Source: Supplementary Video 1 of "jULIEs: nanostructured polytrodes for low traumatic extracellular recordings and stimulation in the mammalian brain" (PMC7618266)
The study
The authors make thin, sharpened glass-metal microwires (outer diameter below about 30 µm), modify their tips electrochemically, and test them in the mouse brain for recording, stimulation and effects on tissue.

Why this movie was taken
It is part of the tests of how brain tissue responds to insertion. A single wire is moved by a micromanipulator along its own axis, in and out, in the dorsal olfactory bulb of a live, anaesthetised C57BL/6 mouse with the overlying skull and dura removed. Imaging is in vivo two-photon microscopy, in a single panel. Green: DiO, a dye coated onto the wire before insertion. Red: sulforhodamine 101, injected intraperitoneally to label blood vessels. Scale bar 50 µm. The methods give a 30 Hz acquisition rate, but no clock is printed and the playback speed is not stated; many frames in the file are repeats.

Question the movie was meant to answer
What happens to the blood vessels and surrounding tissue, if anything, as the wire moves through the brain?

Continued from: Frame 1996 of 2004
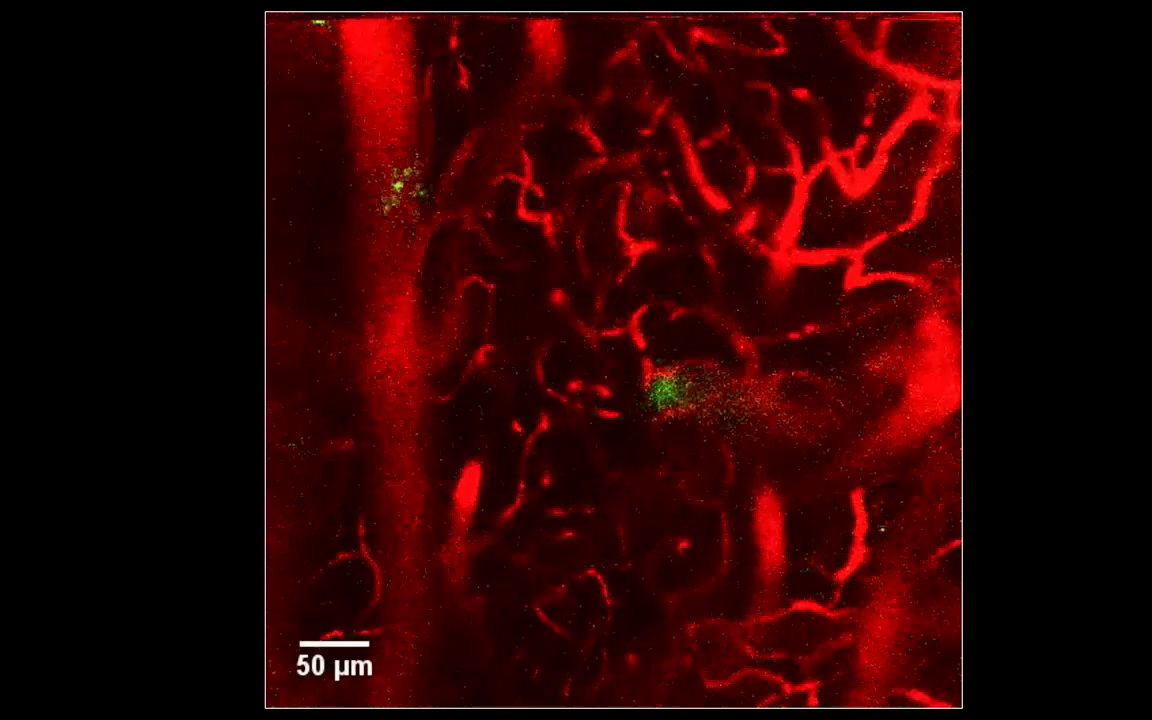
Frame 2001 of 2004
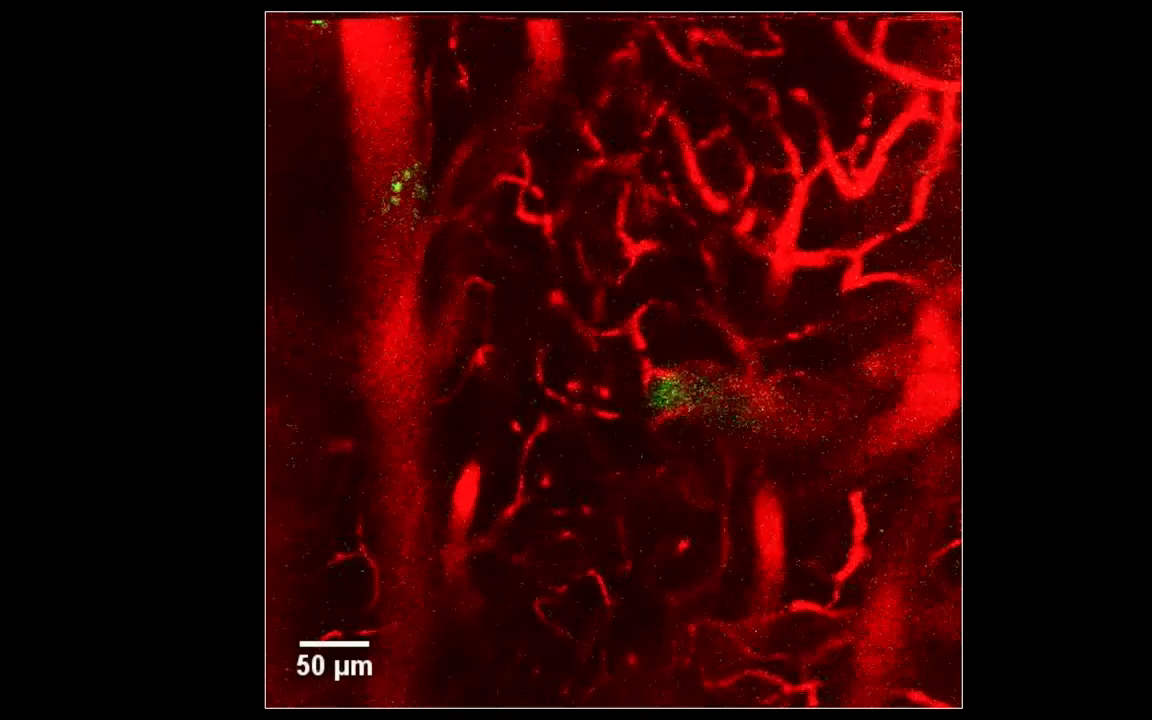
The wire is almost at rest near the end of its withdrawal (a replay of frames 844–849), and the circulation around its path stays filled. The DiO cap remains beside the capillary fork and dims slightly without clear travel, so the tip is probably sitting at the edge of the plane.

The crossing capillary joins its neighbour above the cap more continuously, while the top of the arch beside it fades. A capillary loop well away from the wire also becomes more complete. Changes this quick and scattered, with little wire movement, fit a small shift in tissue depth, perhaps from breathing, pulse or slow relaxation, rather than vessels opening or closing.

The short capillary spots and thin curved capillary uncovered by the tip persist, and no plasma pools in the vacated path. The diffuse band behind the tip keeps its extent, so there is no visible bleeding in this plane, though a slower or deeper leak could be missed. Because the footage is repeated, these are not later views of the tissue, and they cannot show how it fares after more strokes.

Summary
The dorsal olfactory bulb feeds its neurons and glia through a dense capillary mesh embedded in soft neuropil. Sulforhodamine 101 fills the plasma, while DiO marks the wire. The wire probably slid inward over frames 1–335, withdrew until about 900, and moved in again until 1152. From frame 1153 the file replays frames 1–852, so it holds one out-and-in cycle, not two. An abrupt change between 877 and 881 is probably where the recording was joined or refocused; if it is a join, the true order may be insertion from 881, through 1152 and frame 1, then withdrawal to 877. Playback speed is unknown, so these are not real times.

The coating travelled roughly 250 µm along the wire's axis in each direction. Vessels moved with each stroke, but only by about 10 µm from one extreme to the other beside the wire, 6 µm about 150 µm to the side, and 3 µm in tissue beyond its far end. They moved most just after a reversal and then levelled off while the shaft kept sliding. The neuropil probably clings to the coated glass, stretches to a limit, and then slips. Its cells and fluid were unlabelled, so that mechanism is inferred.

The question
In this plane, the vessels are dragged a few micrometres and may be pushed aside, but none visibly ruptures or bleeds. Frames 436–541 show the coating passing the crossing capillary, which stays filled, and frames 721–886 show covered capillaries reappearing filled. Signal in the dark tissue between vessels stays nearly constant through the cycle. The diffuse plasma band behind the wire is strong during insertion (1, 1106) and weaker during withdrawal (541, 849), so it follows stroke direction rather than accumulating as a leak should. In other work, larger cortical electrodes inserted in steps displaced tissue by up to about 35 µm and sometimes ruptured or compressed vessels (PMC7011942).

The movie answers partly. It shows one wire, one plane and one cycle, begins with the wire already inside, and cannot test repeated strokes, flow, cell injury, deeper bleeding or later inflammation. Sulforhodamine can also cross the intact barrier (PMC3324425), so subtle leakage is untested.

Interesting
First, the vessels have two views that depend on stroke direction. Frames 1 and 1106 share a continuous arch and oblique branch; 541 and 849 lose them. At the same wire position the tissue lies several micrometres apart on the two strokes, and the switch follows each reversal over tens of micrometres of wire travel. Friction from the shaft is therefore a better explanation than breathing or pulse, which probably add only brief field-wide shifts. Confidence is high for the pattern and moderate for friction; volumetric imaging with force measurement, at several speeds, would test it.

Second, vessels match within about 1 µm on both sides of the two joins (1149 and 1; 877 and 881). If 877 and 881 are the end and start of one recording, the tissue recovered its shape after a whole stroke pair, which suggests elastic recovery. Confidence is moderate, because the order is inferred, and filled vessels may still be stalled. The unedited recording and line scans of red-cell flow would test this.

Third, DiO-channel specks persist over a large vessel away from the wire. They could be shed dye or autofluorescent perivascular cells. Confidence in their identity is low; imaging before insertion, spectral imaging and a macrophage label would help.

